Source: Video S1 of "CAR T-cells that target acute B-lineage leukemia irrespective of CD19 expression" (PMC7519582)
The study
The authors engineer human donor T-cells with one tricistronic transgene encoding three separate chimeric antigen receptors, against CD19, CD20 and CD22 (CD19/20/22CAR), and compare them with T-cells carrying only the CD19 receptor.

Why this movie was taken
It is an example from the single-cell assay TIMING (time-lapse imaging microscopy in nanowell grids), which measures how long a T-cell seeks a target, how long it stays in contact, and the time from contact to any target death. One square nanowell is shown, with one CD19/20/22CAR T-cell (blue) and two target cells (red); the paper's TIMING measurements used patient-derived UPN02 leukemia cells, though the video legend says only target cells. Green is the death marker (Annexin V in the medium). The grey background appears to be transmitted light. 20x objective, one frame every 5 min for 6 h, clock as hh:mm. Scale bar 10 µm.

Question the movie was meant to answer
How does a single CAR T-cell interact over time with the target cells in its well, and what happens to each cell?

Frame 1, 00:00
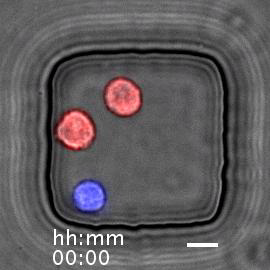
A single CAR T-cell is confined in one nanowell with two target cells, taken here to be leukemia cells, so any contact-dependent damage can be traced to this one effector. The well walls hold the cells, but the whole array sits in shared medium (PMC12935997), so soluble factors or a target's own failing health remain other possible causes of death. The T-cell carries three separate receptors, each binding CD19, CD20 or CD22, so a target that has lost one antigen could still be recognised through another. In T-cells generally, receptor engagement at a tight contact drives actin remodelling and turns the secretory machinery toward the target. Perforin and granzymes released there trigger apoptosis, and one T-cell can detach and kill again. A dying target exposes phosphatidylserine on its outer membrane leaflet, which Annexin V in the medium binds. The movie therefore probes search time, contact duration, the delay from contact to death, and whether one cell handles both targets.

At the start, the system is in its search phase, before any contact. The T-cell is round, about 10 µm across, with no visible leading edge or uropod, so it is probably not yet migrating. About one cell diameter of open medium separates it from the nearer target, which lies by the well wall. Both targets are slightly larger, smooth-edged and separate from each other. No cell shows Annexin V signal, so all three appear alive.

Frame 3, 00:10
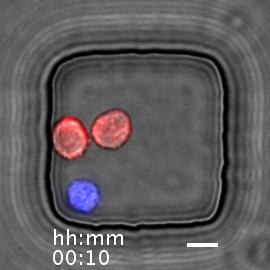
The T-cell is still searching, and so far the targets are closing the distance more than it is. The farther leukemia cell travels about 11 µm in ten minutes, with more of that in the second five, and comes to rest almost against its neighbour by the wall. That neighbour shifts about 3–4 µm toward the T-cell, narrowing the gap to roughly two-thirds of a cell diameter, while the T-cell moves only about 2 µm, sideways toward the wall.

The three cells move by different amounts and in different directions, so a uniform drift of the well cannot explain it. Both targets also become slightly oval, which would fit cortical actomyosin activity and weak amoeboid crawling; leukemic B-cell precursors can be motile in culture. Rolling or local fluid movement remains possible.

The T-cell is still roundish, without a clear leading edge, so there is no sign of directed pursuit. With no contact and no Annexin V signal, killing has not begun.

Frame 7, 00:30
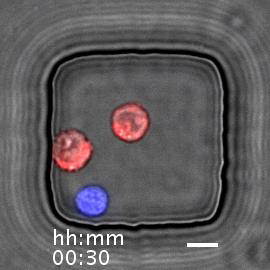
The search phase continues, with a near miss: at 00:20 the wall-side leukemia cell comes within about 2–3 µm of the T-cell, but no contact is seen, and by 00:30 the gap is about 6 µm again. The T-cell stays round and shifts only 1–3 µm per frame with no consistent approach, so it is probably not sensing or pursuing the target across the gap; its CARs need membrane contact to signal.

The targets meet at 00:20, then separate. Both shift the same general way in the next five minutes and partly return, so fluid movement of loosely attached cells may explain some of this. The wall-side target also changes shape, oval with small pointed projections at 00:25, then uneven-edged at 00:30. That suggests active cortical remodelling, although early stress is possible. Without Annexin V signal, there is no evidence of death, and a brief touch between frames cannot be excluded.

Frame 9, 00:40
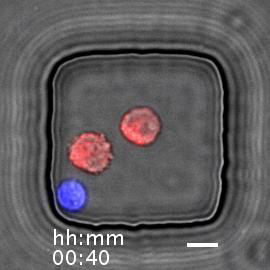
The T-cell is still searching, but it now covers more ground: it moves about 2 µm toward the nearer leukemia cell, then about 5 µm sideways to the well wall, its longest step so far. The gap to that target narrows from about 6 to 3 µm and then stays there, because both cells move apart sideways. With no visible contact, the T-cell's CARs have probably not been engaged, and its round shape without a clear front or rear does not suggest pursuit.

The nearer target looks more like a crawling cell than a drifting one. It leaves the wall at about 3 µm per frame for two frames, first elongating along its path with a small protrusion at its leading end, then forming a spiky edge strongest on that same side. Actin-driven ruffles or filopodia would explain this. The T-cell's opposite movement argues against a shared flow. The spikes appear without contact or Annexin V signal, so they are not evidence of a CAR attack, though unrelated stress remains possible.

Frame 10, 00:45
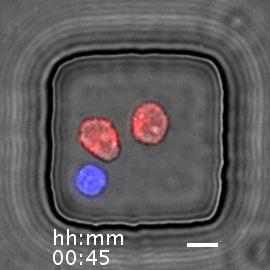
The T-cell is still searching, but it now makes its longest step, leaving the well wall and travelling about 8 µm in the direction the nearer leukemia cell is moving. That target shifts about 5 µm, so their gap stays near 3 µm and the CARs still have no visible contact through which to signal. This could look like following, but the farther leukemia cell also moves about 3 µm broadly the same way. A shared fluid push may therefore contribute, with the T-cell's own motility perhaps explaining its larger step. Its round shape still gives no sign of polarised crawling.

The nearer target has lost its spiky edge and stretched to roughly 16 by 11 µm, with a blunt, paler end. Such fast, reversible reshaping fits actin-driven protrusion and cortical contraction better than progressive death. The long axis lies across its path, however, so the blunt end is not clearly a leading edge. Neither target shows Annexin V signal.

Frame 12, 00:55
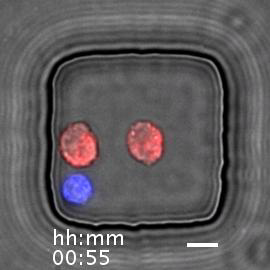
The T-cell is still without visible contact, but it now keeps close company with the nearer leukemia cell. Both move 4–5 µm back toward the well wall by 00:50, then slow, the T-cell to about 1 µm per frame. About 2 µm of medium still separates their visible edges. The farther target moves only about 1 µm in the first step, so well-wide drift cannot explain the paired movement. Local flow remains possible, and a thin membrane tether, too fine to resolve here, is a guess. The T-cell stays round, with no sign of synapse formation.

The farther target then moves about 5 µm toward the T-cell's end of the well, with a small point on its leading side, consistent with weak crawling. The nearer target loses its blunt extension and rounds up, supporting reversible cortical remodelling. Its dye later becomes paler on the side away from the T-cell, but the farther target shows similar patchiness, so this is not evidence of attack. Neither target shows Annexin V signal.

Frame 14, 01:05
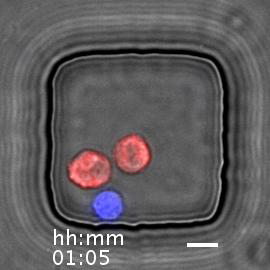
The CAR T-cell and the nearer leukemia cell are now close enough that first contact is possible, though not certain. Both make fast steps of about 9 µm by 01:00: the target runs along the wall while the T-cell moves diagonally out of its path. They then slow to an almost identical 3–4 µm shift in the same direction. Only about 1 µm separates their visible edges in both frames. The matched shift, while the farther target moves about 5 µm toward them, argues against a shared drift and strengthens the guess of a fine membrane link. Simple pushing could also explain part of it.

The T-cell stays round, without flattening against the target, so a mature synapse is unlikely yet. The nearer target trails small points on its wall side as it leaves the wall, and its paler side now leads, which fits a crawling cell with its organelles carried behind. The two targets are nearly touching, and neither shows Annexin V signal.

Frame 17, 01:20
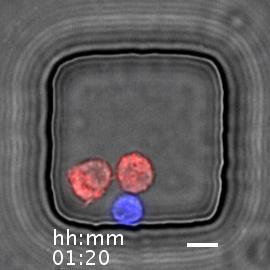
The CAR T-cell makes its first clear contact, and the partner is the leukemia cell that began farther away. By 01:20 their edges meet with no resolvable gap, mainly because this target moves 5–6 µm toward the well wall, while the T-cell shifts about 3 µm and sits between target and wall. CD19, CD20 or CD22 could now engage their receptors, but the T-cell is still round with little flattening. A mature synapse is therefore not shown, and a passing touch remains as likely as the end of the search phase.

The T-cell separates from the original neighbour by 01:10, comes within about 1 µm again at 01:15, perhaps touching it, then leaves a gap of about 4 µm. This weakens my earlier guess of a membrane link between them.

That neighbour grows points and then fine filaments at its wall-side end, with its dye concentrated there and a paler region opposite, possibly the nucleus. This fits a polarised cell with a protrusive or uropod-like end. A faint process also seems to reach the other target. Without Annexin V signal, neither target shows evidence of death.

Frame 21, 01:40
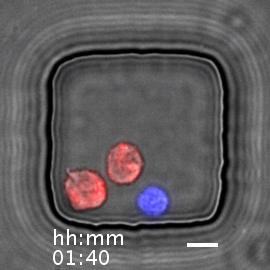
The CAR T-cell fails to turn its contact into a stable conjugate and stays in its search phase. A gap of about 2 µm separates it from the contacted leukemia cell by 01:25, and about 4 µm by 01:40. That target pulls away first. The T-cell then moves off along the well wall in steps lengthening from about 2 to 4 µm, still without a clear front or rear. Contact is visible only at 01:20, with gaps at 01:15 and 01:25, so it lasted under about 10 minutes. Earlier work with this assay counts only stable contacts longer than 5 minutes as conjugates (PMC9433104), and this touch does not clearly qualify. Adhesion or CAR signalling was probably too weak to arrest the T-cell, although a lethal hit during the brief touch cannot be excluded.

The other target loses its filaments by 01:25, runs about 7 µm into the well corner, then smooths and grows a new thin process by 01:40. Its dye-rich side shifts toward its neighbours, suggesting repolarisation or rotation. This reversibility, without Annexin V signal, fits living, motile cells.

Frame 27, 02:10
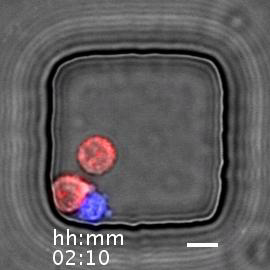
The CAR T-cell switches from passive-looking searching to directed crawling, then forms its first convincing conjugate, with the leukemia cell in the well corner rather than the one it touched earlier. It is still round and about 13 µm from this target at 01:55. By 02:00 it has spread with fine filopodia-like processes, and by 02:05 it is about 22 µm long, with a broad, thin front facing the target, a narrow waist and a compact rear. This fits actin-driven protrusion with myosin contraction pulling the body forward, and suggests its earlier round-state shifts were largely passive. The trigger is unclear; an unresolved touch or delayed activation is possible.

By 02:10 the T-cell has advanced about 17 µm and shortened against the target, with a broad, close interface and small projections at its rear. CAR engagement and early synapse assembly are probable. The target bulges toward the T-cell, perhaps pulled by adhesion, and has no Annexin V signal. The other target remains round and unattacked.

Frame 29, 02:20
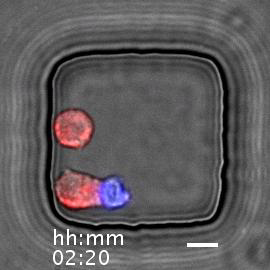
The CAR T-cell now keeps its grip on the corner leukemia cell, and the junction holds under strain, which supports a real adhesive conjugate. The T-cell first swings about 5 µm around the target's surface by 02:15, then moves about 4 µm away from the wall without letting go. The target is drawn into a pear shape whose neck ends in a broad, roughly 8 µm interface. CAR binding, probably reinforced by the integrin LFA-1 on target ICAM-1, could carry this load, with T-cell actomyosin pulling. In other cytotoxic T-cells, such force helps perforin act. Alternatively, the target may be extending itself, since its dye-rich region now faces the T-cell and its paler, possibly nuclear, region lies opposite.

The T-cell forms a small rear knob facing away from the target, so it stays polarised. No Annexin V signal appears, so no death is reported yet. The other target moves away to the wall at about 6 µm per frame, leaving one-to-one engagement.

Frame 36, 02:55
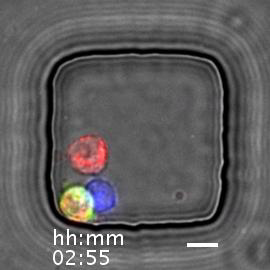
The CAR T-cell has killed the corner leukemia cell, and the death looks apoptotic at first. By 02:25, about 15 minutes after the first convincing conjugate, the target abruptly shrinks and blebs. By 02:30 it is a compact, dye-dense body of about 10 µm, with fragments along the T-cell. Perforin-delivered granzymes probably activated caspases, whose cleavage of ROCK1 is known to drive such contraction and blebbing (PMC8087448); the lethal hit was therefore probably delivered by 02:20. Death-receptor signalling could contribute.

Annexin V lags behind this collapse. A small, weak patch appears on one side of the target at 02:40, about 15 minutes after the collapse, then spreads across most of it by 02:45 and is strong by 02:50. By 02:40 the target has also swollen again, with pale blebs around a dense core, suggesting membrane failure after the initial apoptosis, which may let Annexin V inside.

The T-cell loses its rear projection and rounds up by 02:40, but stays beside the corpse. It shows no clear Annexin V signal. The surviving target briefly ruffles and moves about 9 µm nearer, ending about 1 µm from the T-cell, still Annexin V-negative.

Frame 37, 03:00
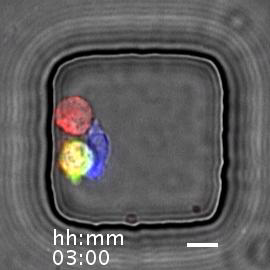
The CAR T-cell switches back to a crawling form and reaches the surviving leukemia cell while still attached to its first victim. In five minutes it goes from round to about 20 µm long, with a narrow, pale tip at the survivor's edge and dye concentrated at the opposite end, as expected of a T-cell with a thin front and a trailing uropod. The tip probably makes first contact, but the interface is small, so a second synapse is not shown.

T-cell and corpse move together about 15 µm along the wall, so the T-cell is probably towing its victim through adhesion that outlasts the kill. The survivor moves about 13 µm the same way, so pushing or fluid flow could contribute, although flow alone would not explain the T-cell's polarised shape.

Annexin V is now brighter and more even across the corpse, with a positive bleb at its trailing side, fitting progressive phosphatidylserine exposure and membrane failure. The survivor stays round, smooth and Annexin V-negative.

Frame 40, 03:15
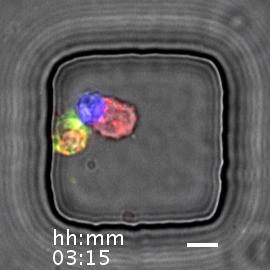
The CAR T-cell now turns its first touch of the survivor into a probable second synapse while still attached to its first victim. By 03:05 it has pulled in its thin crawling front and spread across the survivor as a cap with an interface of roughly 8–10 µm. The switch from migration to spreading fits receptor engagement driving actin remodelling, although antigen binding and granule delivery are not visible.

The contact holds through 03:10, with only a small projection at the T-cell's side, and survives a sharp rearrangement by 03:15. The survivor swings about 15 µm away from the wall around the T-cell, while T-cell and corpse shift together about 7 µm. These unequal movements with both contacts intact support real adhesion.

The survivor is now elongated, with an uneven edge and mottled dye. This could be its own motility, pulling or early injury; without shrinkage or Annexin V signal, death is not shown. On the corpse, Annexin V becomes patchier around a dye-dense core, with a positive bleb beside the T-cell, consistent with continued breakdown.

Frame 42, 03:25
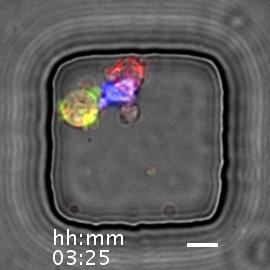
The CAR T-cell has almost certainly delivered a second lethal hit, making it a probable serial killer. At 03:20 it is flattened against the survivor along a straight interface of about 9 µm, which strengthens the case for a mature synapse. The target has rounded up, but it carries a small bleb at the pole facing away from the T-cell, perhaps the first sign of injury. By 03:25 it has collapsed into a ragged, blebbing body with clumped dye, about 25 minutes after first touch. A pale, 6 µm body beside the T-cell is probably a large bleb or fragment from it. Annexin V is still absent, as in the first kill, where collapse also came before clear signal, so apoptotic contraction is likely and the marker should lag.

The T-cell is stretched between both victims, with a thin process still reaching the first. That corpse is rounder and slightly swollen, with more diffuse dye and a strong Annexin V rim, fitting secondary necrosis. Some victim dye overlaps the T-cell, but overlying fragments could explain this without uptake.

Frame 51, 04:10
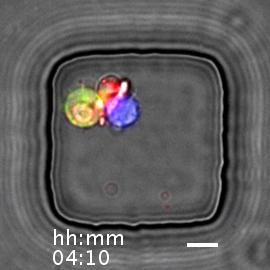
The second leukemia cell completes its collapse, so the CAR T-cell is now a convincing serial killer. By 03:30 the target has shrunk to a mottled body shedding blebs, and by 03:40 it is compact and dye-dense, with bright, refractile fragments, as expected of caspase-driven contraction. Annexin V outlines its side near the first corpse by about 03:50 and is distinct from the corpse's own signal at 03:55, roughly 25–30 minutes after collapse. It remains partial. This supports the predicted lag, although debris from the first corpse could contribute. A thin, clear blister surrounds part of the remnant by 04:10, suggesting that its membrane is lifting or failing.

The T-cell swings this victim around until all three bodies cluster, and it stays motile after the kill. At 03:45 it spreads a broad, thin, pale sheet along the victim, which fits an actin-driven lamella. The sheet is withdrawn by 03:50, when fine projections appear on its free side, followed by a pale protrusion at 04:00. By 04:10 the cell is round again. It shows no clear Annexin V signal, so it probably remains alive but does not detach. Residual adhesion may hold it. Victim dye persists where the cells meet, from overlap or perhaps membrane uptake. The first corpse keeps a dense core inside an Annexin V-positive shell.

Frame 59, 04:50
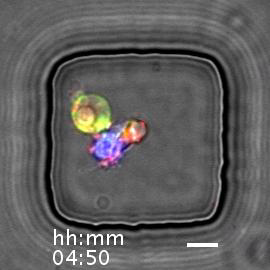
The second victim breaks apart while the CAR T-cell becomes active again, so its death has moved from contraction to disassembly. The T-cell is still round at 04:15, but by 04:20 it has pushed between the bodies, elongating by 04:25, and the victim lies around it as dense, refractile pieces. A beaded strand joins pieces at 04:35, resembling the beads-on-a-string protrusions that shed apoptotic bodies in dying monocytes (PMC4490561). T-cell pulling on a weakened corpse could equally tear it apart. By 04:45 the main remnant is only about 7 µm across, with Annexin V along one side, which strengthens the case for a second kill.

The T-cell ends about 12 µm from its earlier position, still touching the first corpse and tethered to the remnant. A small Annexin V patch, about 3 µm wide, overlies the middle of the T-cell at 04:20 and its corpse-facing edge at 04:25. It never becomes a rim and no longer overlies the cell body by 04:30, so a victim fragment above or below the cell is more likely than T-cell death. Victim dye later dots its ragged surface, probably as adherent debris, though membrane uptake (trogocytosis) is possible. Its own blebbing cannot be excluded. The first corpse stays swollen around its dense core.

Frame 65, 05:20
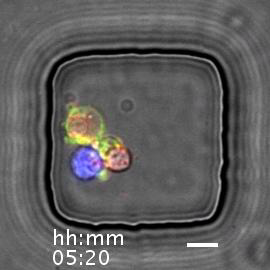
The CAR T-cell stops crawling and rounds up, which fits a shift from active pulling to a quieter state as the corpses degrade beside it. By 05:05 its ragged surface has become a smooth, round outline about 10 µm across. Most victim dye gathers into small blebs at its edge and then largely disappears from it, so the dots I noted were mainly adherent debris rather than stable membrane uptake. This recovery without an Annexin V rim also argues against T-cell apoptosis; a brief pale overlap with Annexin V on its corpse-facing side at 05:15 is gone by 05:20. An Annexin V-positive body about 3 µm across then sits at its edge at 05:20. This body shows no T-cell dye, so it is probably a fragment shed by a victim.

The second victim's Annexin V signal strengthens from about 04:55, when it appears beside the remnant, and from 05:05 it forms a shell over a swollen blister beside an 8 µm dye-rich core. That strengthens the case for a second death, probably now with membrane failure. In the first corpse, the core blurs at 05:00 and can be made out again at 05:05 and 05:15, so rotation or focus explains the change better than internal breakdown.

The T-cell still does not detach, perhaps held by residual adhesion.

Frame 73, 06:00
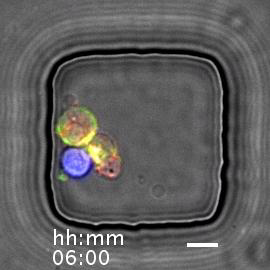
The CAR T-cell outlasts both victims, ending round, smooth and without an Annexin V rim, so the serial kill shows no sign of costing its life so far. Survival is not assured in this system: in earlier CD19 CAR T-cells followed in this assay, 28% of serial killers and 50% of single-target killers themselves became apoptotic (PMC4288473). The cell is quiet but not inert. Ragged projections appear on its free side at 05:25 and are gone by about 05:40, and a short, blunt extension reaches the first corpse at 05:55 before it rounds up again. These brief changes fit a responsive actin cortex, while the lasting contacts suggest residual adhesion still prevents release. Small Annexin V-positive bodies lie beside or over its edge in several frames, including the last, and some signal overlaps its corpse-facing side. They do not spread around it, so they are probably victim debris, although a bleb of its own cannot be excluded.

The second victim keeps degrading. Its dye-rich core becomes smaller and less refractile as the Annexin V-positive blister beside it enlarges by 05:55, probably as water enters through failing membrane. The first corpse remains a swollen, Annexin V-rimmed ghost around a round core.

Slow search, rather than slow killing, thus limited this T-cell: about two hours to a stable conjugate, then 15 and 25 minutes from contact to collapse.

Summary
One CAR T-cell killed both leukemia cells in turn and was itself apparently alive at the end. For about two hours it stayed round and searched with little sign of directed movement, while the targets reshaped and probably crawled. A contact around 01:20 was lost by 01:25. At 02:00–02:05 the T-cell polarised and crawled to the corner target, forming a broad conjugate by 02:10. CAR binding there probably triggered perforin and granzyme release. The target shrank and blebbed by 02:25; Annexin V was first detectable at 02:40 and clear across it by 02:45.

Still attached to this corpse, the T-cell polarised again, probably touched the survivor at 03:00, spread over it by 03:05, and flattened against it by 03:20. The second target collapsed by 03:25, became partly Annexin V-positive from about 03:50, then fragmented from 04:20. Both corpses later swelled, consistent with secondary necrosis. The T-cell moved among the remains, rounded up by 05:05, and ended without an Annexin V rim at 06:00, with only local Annexin V-positive spots beside it that are probably debris.

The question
The movie answers the question clearly for this well: one CAR T-cell engages two targets in sequence, both die, and it shows no clear sign of death by 06:00. Frames at 02:10–02:25 show the first conjugate and collapse, with Annexin V following at 02:40–02:50. Frames at 03:00–03:25 show the second, with weaker Annexin V support from 03:50. Contact to collapse took about 15 and 25 minutes, within five-minute sampling. Contact duration after killing is only a minimum, because the T-cell never clearly detaches. The mechanism is answered only partly: neither CAR engagement, the antigen used, nor granule release is visible, and there is no control T-cell.

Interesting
1. The T-cell lost its 01:20 contact, then polarised 40 minutes later and killed the other target first. That touch may have primed it, or motility may have begun independently. Confidence is low, as this happened once. Calcium imaging with antigen-negative targets, across many wells, would test priming.

2. The T-cell killed its second target while still bound to its first victim and never clearly left the corpses. This is unlike earlier CD19 CAR T-cells in the same assay, in which detachment usually preceded target apoptosis, including for serial killers (PMC9433104). Release may therefore not be required for serial killing. I am confident of the lasting proximity, less so of true adhesion. LFA-1 blockade or CAR-antigen knockout after conjugation, plus membrane labels, could separate integrin, CAR and passive sticking; membrane labels would also test trogocytosis.

3. Annexin V appeared about 15 minutes after collapse in the first target, becoming clear at 20, and about 25 minutes after collapse in the second, so scoring death by this marker alone would overstate killing time. In other nanowell movies, a label-free detector placed death at Annexin V onset or one or two frames earlier (PMC12935997), and in melanoma cells Annexin V was late and missed many deaths (PMC10563152). The lag is clear for the first target, less so for the second. Its cause could be slow phosphatidylserine exposure, slow binding or weak detection. A caspase reporter, a membrane-permeability dye, Annexin V titration and faster imaging would distinguish these.

